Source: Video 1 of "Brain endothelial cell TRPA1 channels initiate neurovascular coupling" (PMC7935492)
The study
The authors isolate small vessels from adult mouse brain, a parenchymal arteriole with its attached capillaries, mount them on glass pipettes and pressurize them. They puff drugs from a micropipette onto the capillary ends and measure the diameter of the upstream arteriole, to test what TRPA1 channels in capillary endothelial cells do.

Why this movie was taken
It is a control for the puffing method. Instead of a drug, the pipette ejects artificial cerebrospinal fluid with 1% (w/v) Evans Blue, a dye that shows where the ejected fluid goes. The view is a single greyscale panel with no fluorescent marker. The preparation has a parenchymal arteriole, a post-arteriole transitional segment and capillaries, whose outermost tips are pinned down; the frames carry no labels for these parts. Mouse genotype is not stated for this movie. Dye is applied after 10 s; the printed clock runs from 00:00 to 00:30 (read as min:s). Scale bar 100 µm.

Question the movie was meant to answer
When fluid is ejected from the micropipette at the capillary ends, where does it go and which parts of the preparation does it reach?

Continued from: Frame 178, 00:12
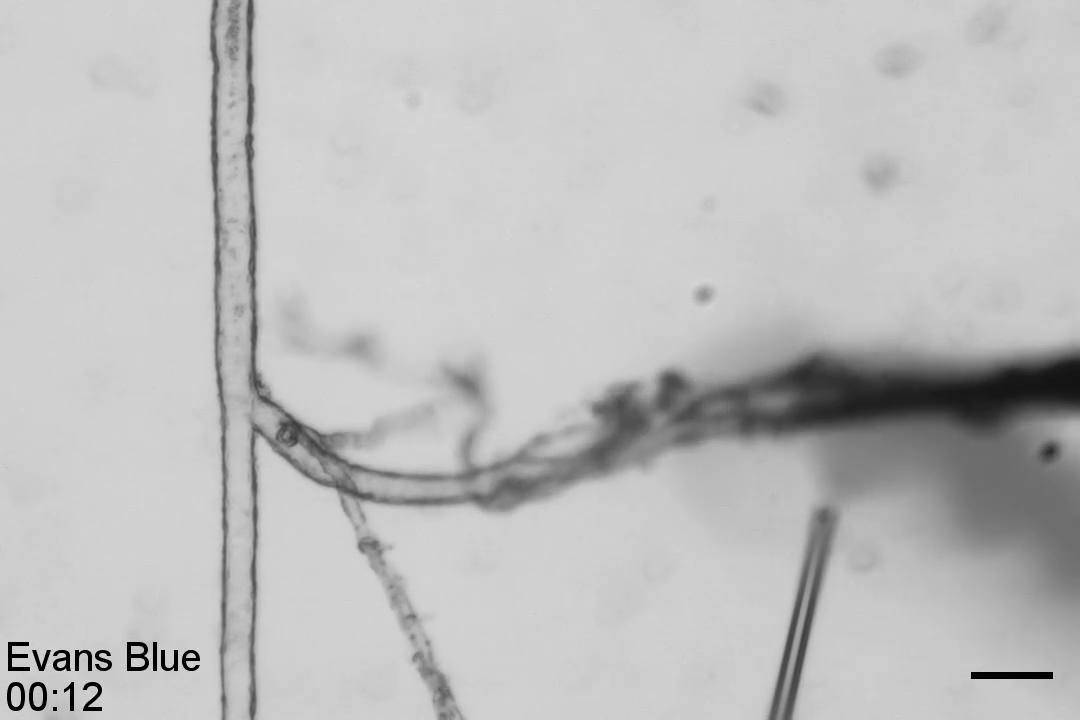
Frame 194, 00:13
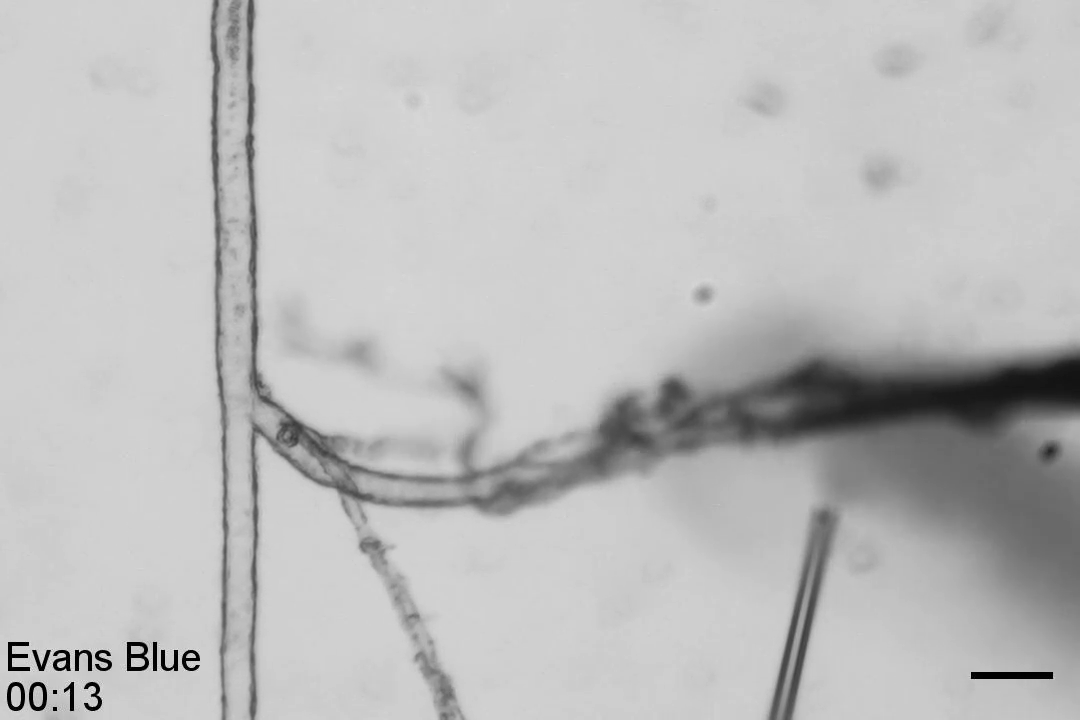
The bath flow sweeps the ejected dye past the outermost capillary ends in repeating pulses, while ejection itself continues without a break. A lobe of Evans Blue swells beside the capillary ends, travels outward and merges into a smooth, slanting band, and this repeats at an apparent four times a second, close to the limit of what the frame rate can follow. The loose strand and the capillaries rise with the lobed phase and fall with the smooth one, at the same rhythm as before the puff. This shared rhythm strongly favours periodic bath flow, possibly from a perfusion pump; the arteriole's diameter does not follow it, so the movement is probably passive.

The weak shading on both sides of the capillaries darkens steadily through these cycles, by nearly half, and its arteriole-facing edges creep about 20 to 40 µm nearer. Out-of-focus tissue cannot explain that, so dilute dye is very probably spreading around the distal capillaries. It still stops nearly 500 µm from the arteriole, and the bath beside the transitional segment stays visibly clear. The arteriole keeps its diameter about three seconds into ejection, so neither the fluid nor the flow disturbance has visibly changed it so far.

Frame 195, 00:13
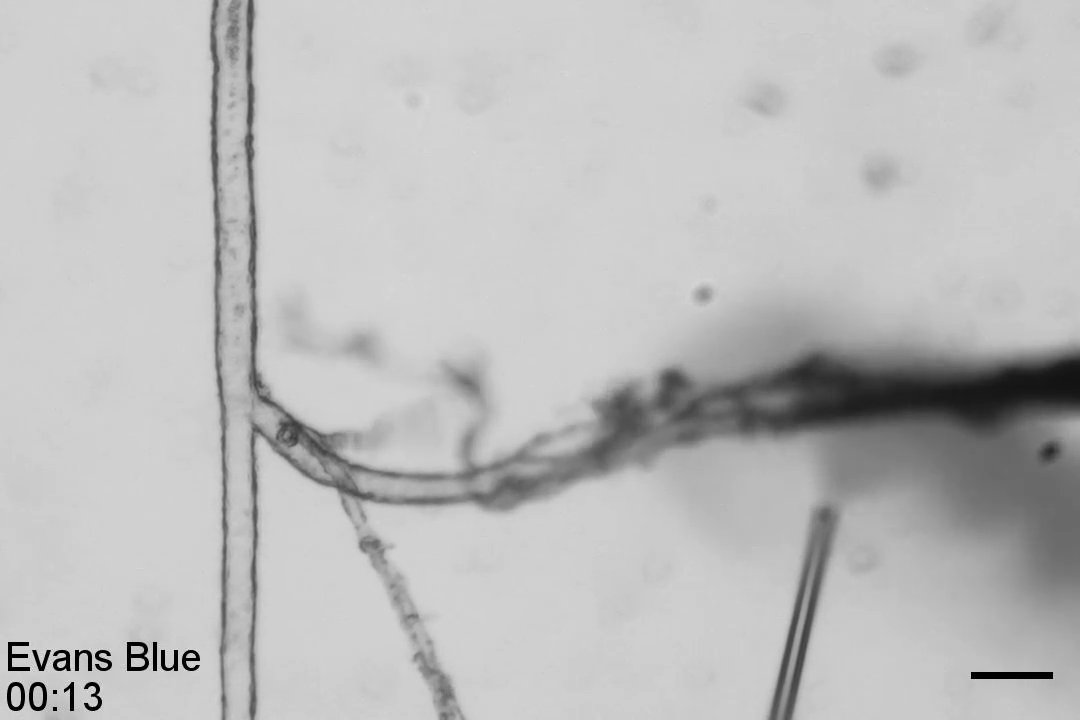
The bath flow enters another pulse, swinging the ejected stream back against the outermost capillary ends while ejection continues. The slanting band of Evans Blue rises into a fuller patch along the lower edge of the dark tissue, with a separate lobe farther out. The loose strand lifts again, and the capillary tangle shifts about 5 to 7 µm the same way without evident narrowing, so passive bending remains the likeliest explanation.

The weak shading on the near side of the capillaries keeps its rounded edge, and the shading on the far side lies directly across from it. The two are probably parts of one dilute dye cloud passing over or under the tangle, perhaps in slower fluid at another depth, since it extends against the main stream. More of the distal capillary bed may therefore be exposed than the dense plume suggests. The cloud still ends nearly 500 µm from the arteriole, with no dye visible beside the transitional segment, and the arteriole keeps its diameter.

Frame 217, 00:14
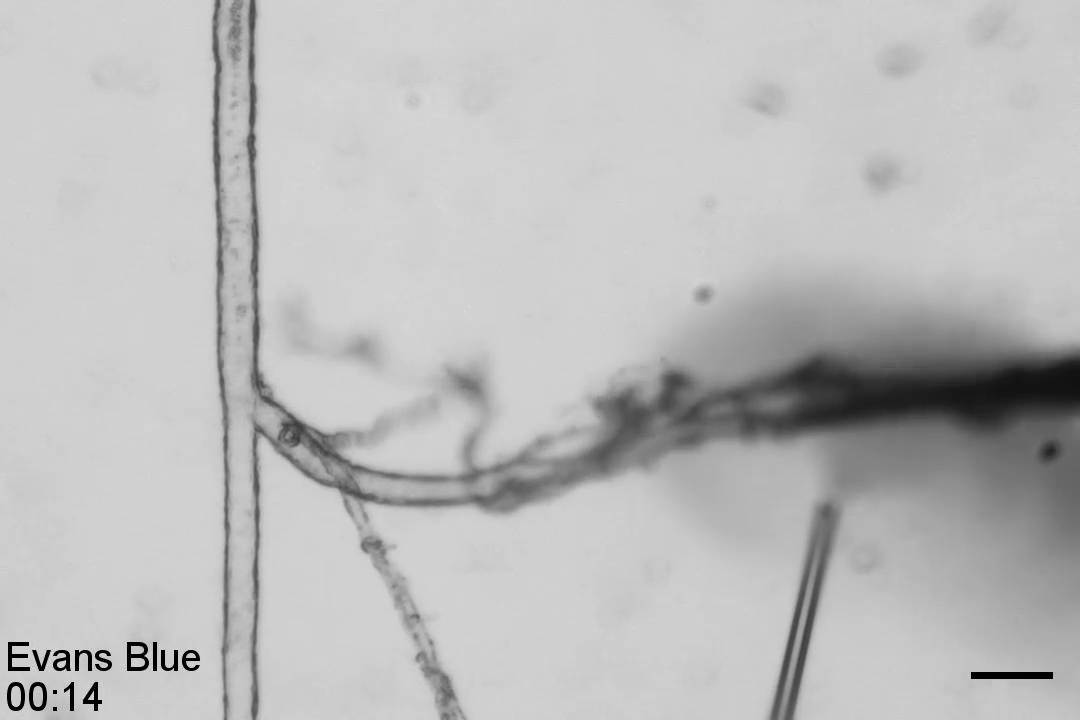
The ejected fluid now reaches both sides of the distal capillaries. The dilute Evans Blue beyond them, which earlier sat in a short patch, darkens and broadens over about a second and a half, then lengthens by about 100 µm along the far edge of the dark tissue and pinning pipette, nearly all of it in the last half second. This exceeds the pulse-to-pulse fluctuations, so dye is very probably passing over or under the tangle and being carried outward by the bath there too. The distal endothelium is therefore probably exposed on more than one face, although the cells themselves remain hidden.

On the near side, ejection still feeds the pulsing stream. The arteriole appears to shift about 2 µm sideways, but bath debris shifts with it, so this is movement of the whole view rather than of the vessel.

The near-side cloud has stopped advancing at about 485 µm from the arteriole, while the far-side cloud creeps on to about 470 µm. No dye is visible along the transitional segment. The arteriole keeps its diameter about four and a half seconds into ejection.

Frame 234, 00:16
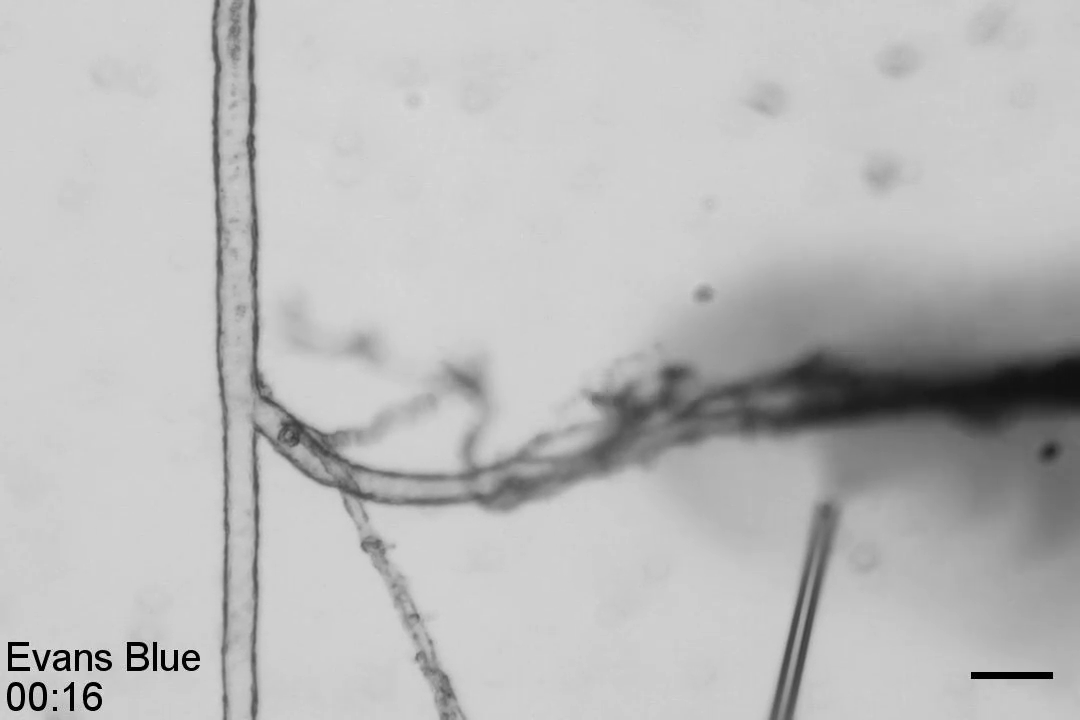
The bath now carries dye outward along both sides of the distal capillaries. On the far side, the Evans Blue cloud stretches along the dark tissue and pinning pipette until it leaves the field early in this interval, and it stays there as a longer, more even band. That persistence strengthens the view that dye slips over or under the tangle and is then swept away from the arteriole, rather than pooling. The dilute, rounded part on the near side looks slightly paler, perhaps because bath flow is thinning it, though pulse phase could also explain this.

Ejection still feeds the near-side stream, which passes through about five more cycles of lobes and smooth flow, so the distal endothelium probably still receives a fluctuating concentration.

The near-side cloud's edge holds about 485 µm from the arteriole, and the far-side edge creeps to about 455 µm, with no visible dye along the transitional segment. The arteriole keeps its diameter nearly six seconds into ejection, so neither the vehicle with dye nor the flow has visibly changed it yet.

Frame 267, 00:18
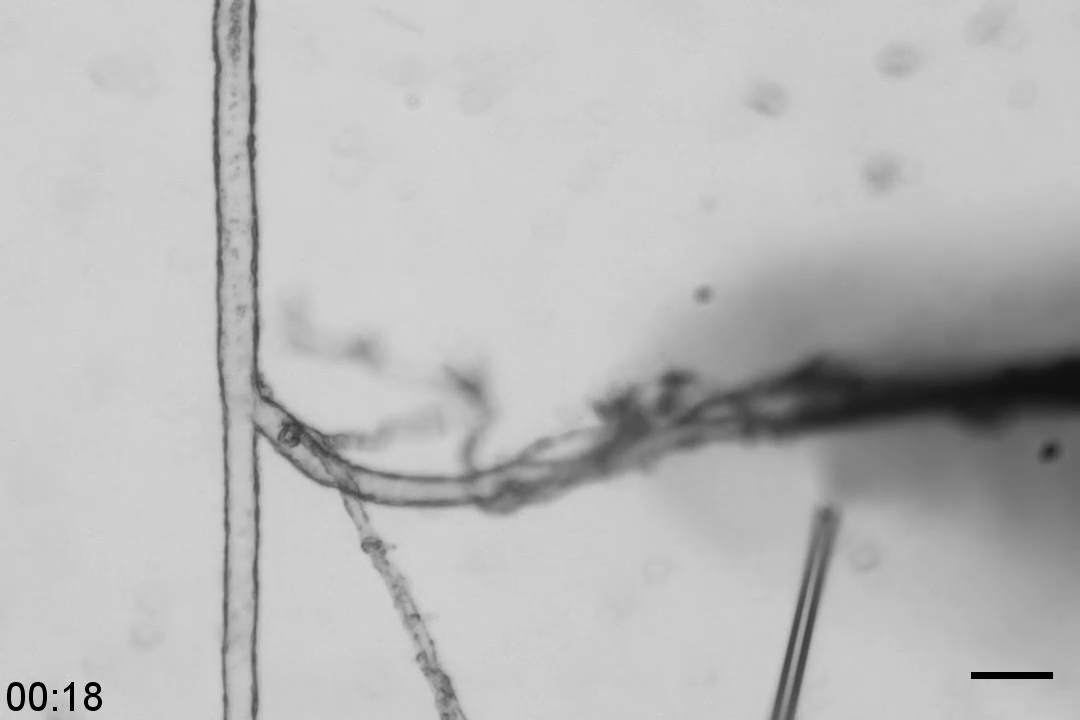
The far-side dye keeps spreading even as ejection may be ending. The Evans Blue caption, which probably marks the ejection period, disappears at 00:18, but the near-side plume still reaches the pipette tip undiminished, so a stop in flow is not yet visible. Fluid already ejected would take time to clear.

On the far side, the dilute band broadens by a few tens of micrometres away from the capillaries, with a softer outer edge. Dye is probably still passing around the tangle and mixing sideways as the bath carries it outward. The distal endothelium therefore probably remains exposed, while the loose strand's continued sway shows the bath is still pulsing.

The far-side cloud's arteriole-facing edge has settled at about 450 µm from the arteriole and the near-side edge at about 480 µm, both short of the point where the transitional segment breaks up into capillaries. The bath beside the transitional segment remains visibly clear. The arteriole keeps its diameter nearly eight seconds after ejection began, longer than the five seconds or so that a capillary-evoked dilation took to start in a similar preparation (PMC8414797), so neither dyed fluid nor flow disturbance has visibly altered it, although a slower response remains possible.

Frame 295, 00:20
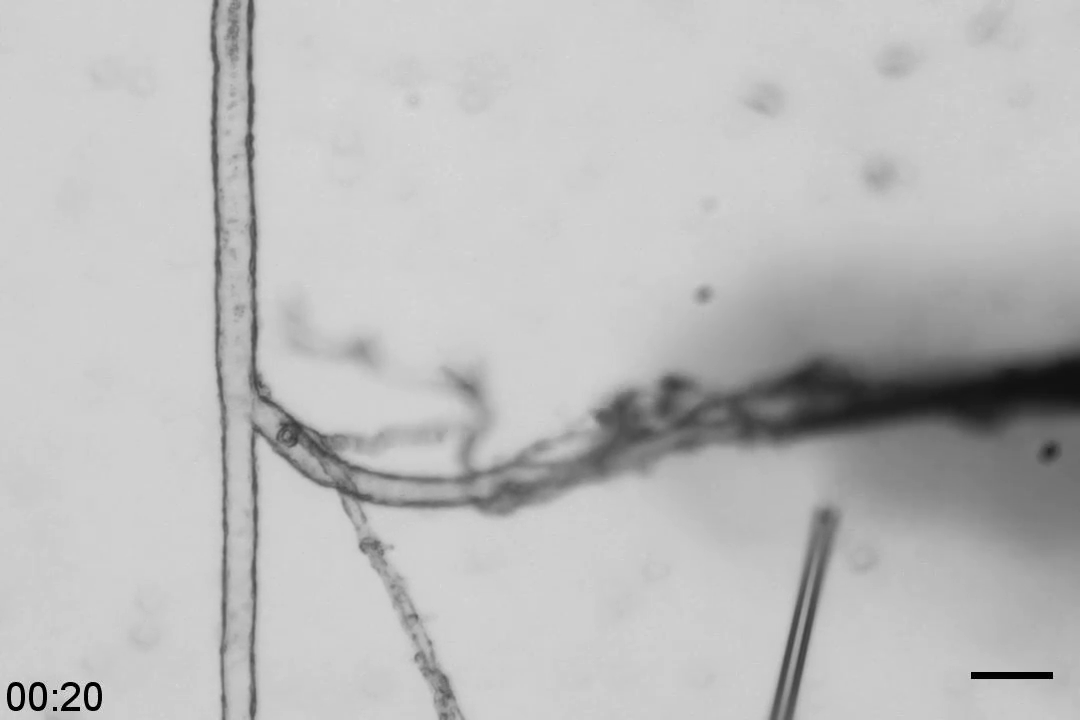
The ejection pipette shuts off only at the end of this interval, just after 00:20. Through about eight more pulses of bath flow, Evans Blue stays joined to its tip as the plume alternates between lobes and a slanting band. Then, within a few frames, the dye just beyond the tip pales, and the dense band begins slightly downstream, whereas earlier smooth phases stayed attached. The vanished caption therefore did not mark an immediate stop; residual pressure may have kept fluid flowing, or the caption may have been timed loosely.

The distal capillaries probably remain exposed, because dye still flanks them on both sides. The far-side cloud looks a little paler at its arteriole-facing margin, perhaps an early sign of washout, but this needs to persist.

No dye is visible along the transitional segment. The whole view, including bath debris, shifts back by about 2 µm, and the arteriole does not change diameter about ten seconds after ejection began, so no response to the vehicle, dye or flow is visible yet.

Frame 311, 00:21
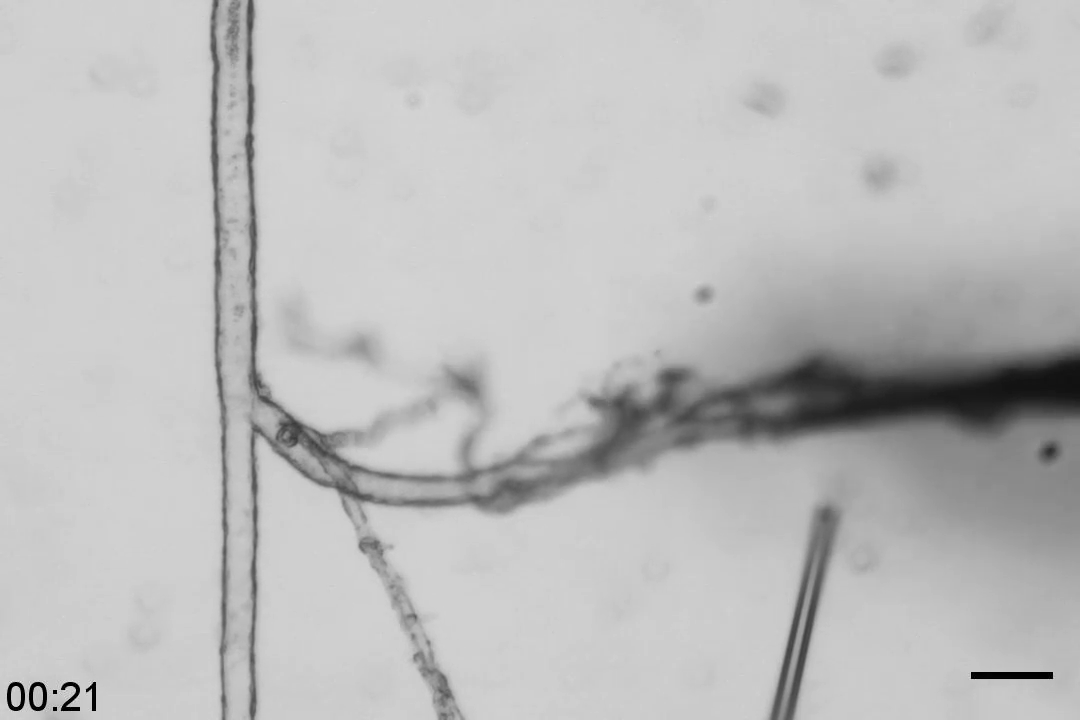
Ejection has stopped, and the bath is now clearing the distal capillaries. The gap of paler fluid that opened beyond the pipette tip persists and widens, as the trailing edge of the dense Evans Blue moves about 45 µm farther from the arteriole. The loose strand goes on lifting and falling, yet no dye lobe forms beside the tip as it did in earlier pulses, so the bath is still pulsing but its dye supply is gone. A faint haze is left at the tip, as before the puff, though still somewhat darker because residual dye has not cleared around it.

The near-side dye pales quickly, losing more than a third of its absorbance beside the capillary ends in about a second. The far-side cloud lingers, losing about a fifth, but its arteriole-facing margin also retreats by a few tens of micrometres, which supports the early washout suggested last time. Slower flow or residual dye around the tangle could explain the lag, so exposure probably outlasts ejection there.

The dye withdraws without reaching the transitional segment, and the arteriole keeps its diameter.

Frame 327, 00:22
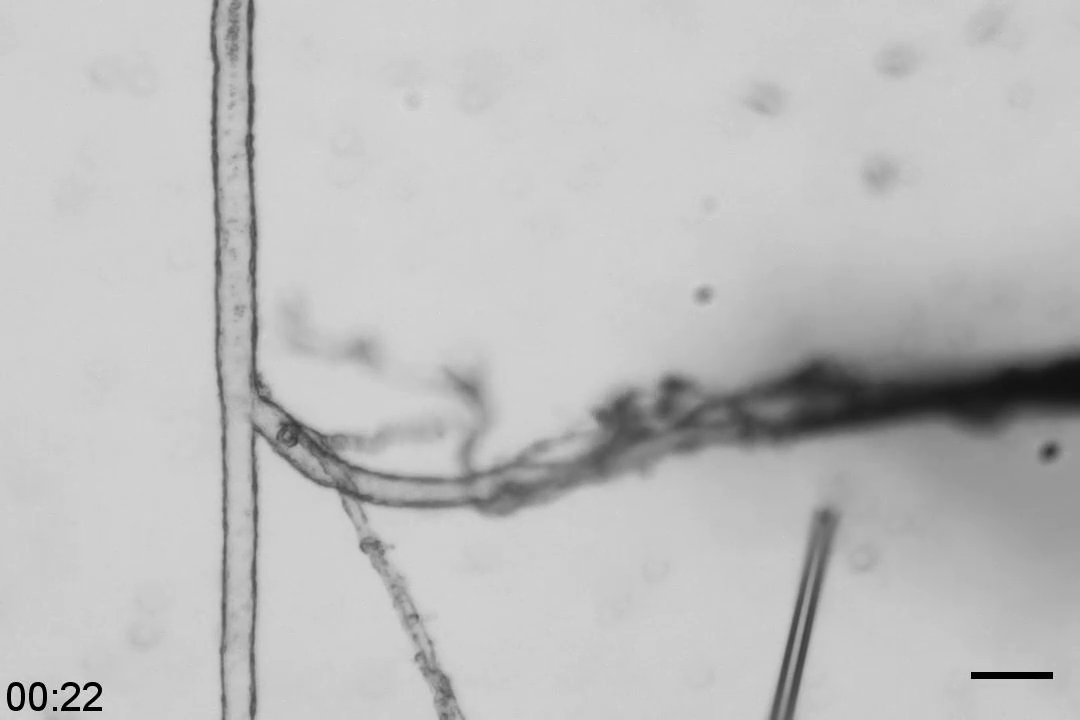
The bath keeps clearing the distal capillaries on both sides. The loose strand goes through several more falls and rises, and no Evans Blue lobe forms at the pipette tip in any phase, which confirms that the dye supply is off while the bath still pulses. Only a faint haze at the tip remains, a little darker than before the puff.

Dilute dye still flanks the capillary ends and pinning pipette. The near side now clears more slowly than in the first second after ejection stopped, while the far-side cloud has caught up: each loses about a quarter of its remaining absorbance here. Fluid close to these surfaces probably moves slowly and exchanges poorly with the bath, so a drug delivered this way could act for at least a couple of seconds after the puff.

The capillary tangle flexes with each pulse and returns, consistent with passive bending. No dye appears along the transitional segment, and the arteriole keeps its diameter about 12 seconds after ejection began.

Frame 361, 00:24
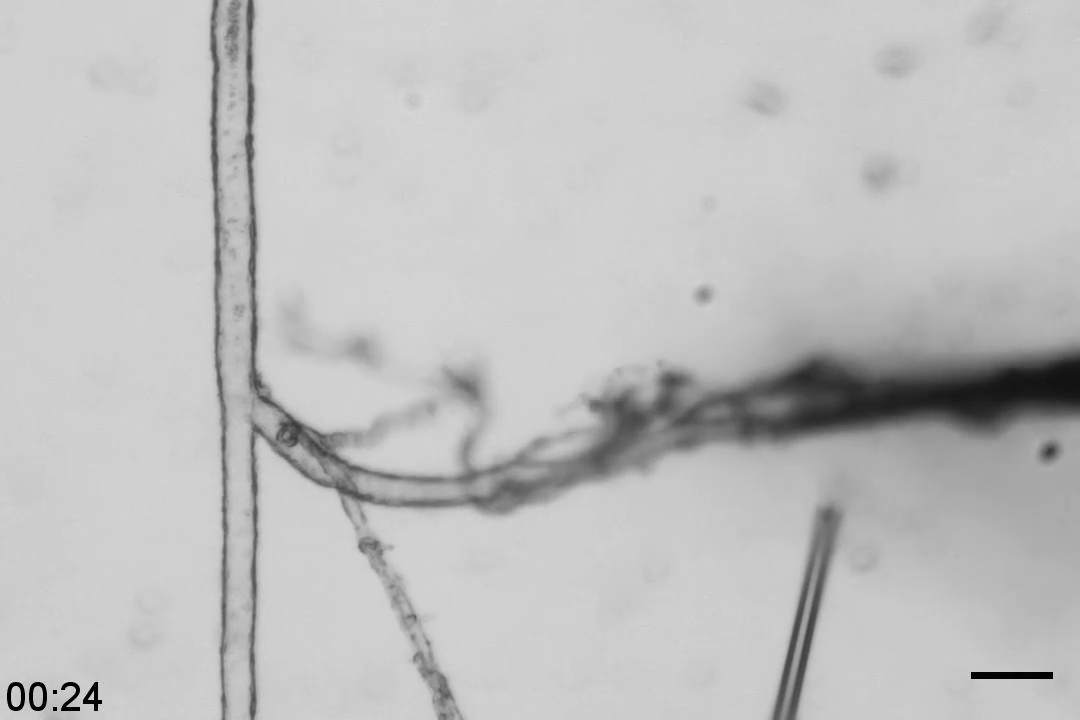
The bath continues to wash out the distal capillaries, and the far side is now clearing faster than the near side. Over about two seconds the dilute Evans Blue there fades gradually by roughly a third to two fifths, to a weaker shade along the capillary ends and pinning pipette. The near-side remnant also pales but stays broad and diffuse downstream of the ejection pipette. No new plume feeds either cloud, so dilution and outward flow are probably removing what is left. Residual dye persists almost five seconds after ejection stopped, so weak exposure to a puffed drug could last that long or longer.

The loose strand lifts and falls several times a second, and the capillary tangle sharpens as the strand rises. The pulsing bath therefore probably moves the tissue in depth as well as sideways, so apparent capillary width is a poor guide to calibre here.

No dye appears along the transitional segment, and the arteriole keeps its diameter about 14 seconds after ejection began.

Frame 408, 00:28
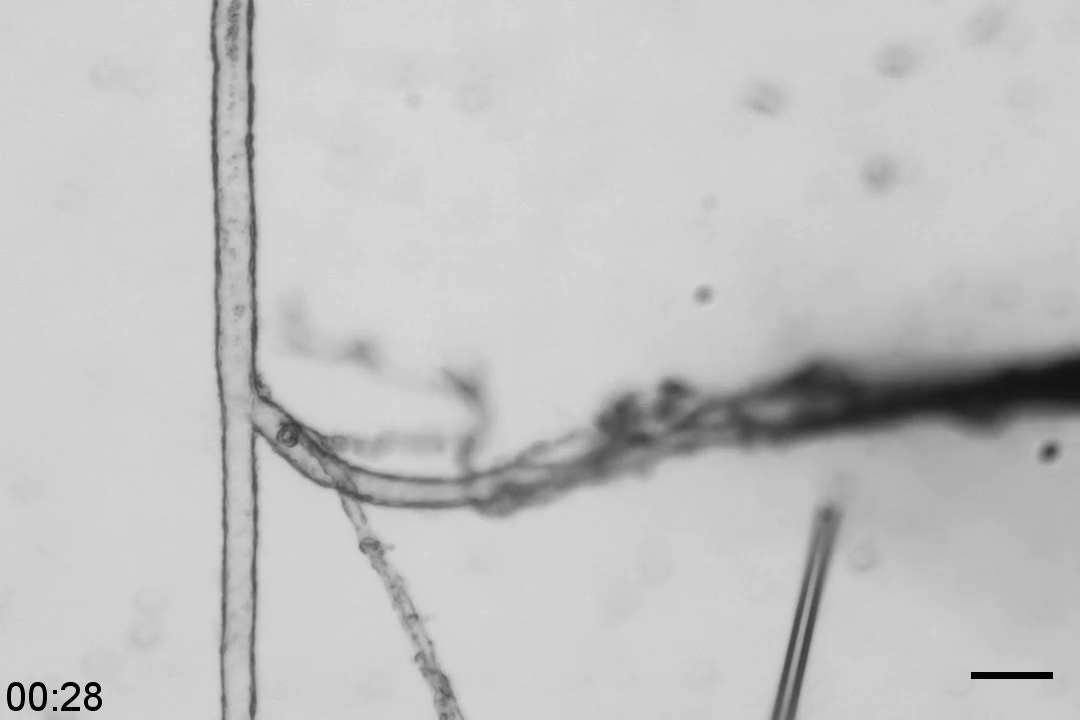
The bath is still clearing the distal capillaries, but slowly, so weak exposure could long outlast a puff. The dilute Evans Blue on their far side fades gradually over these three seconds or so, leaving faint shading along the pinning pipette. The near-side remnant changes less and stays broad, downstream of the ejection pipette. About eight seconds after ejection stopped, dye probably remains in slowly exchanged fluid near these surfaces, although the small haze at the tip may also feed traces into the near side.

The loose strand keeps rising and falling, and the tangle blurs and sharpens with it, so pulsing flow still moves the tissue passively.

The residual dye shows no backward spread: the bath beside the transitional segment and arteriole stays visibly clear. The arteriole also keeps its diameter about 18 seconds after ejection began. This supports delivery restricted to the distal capillaries without a visible response to vehicle, dye or flow, but the arteriole's tone, and thus its capacity to dilate, remains untested here.

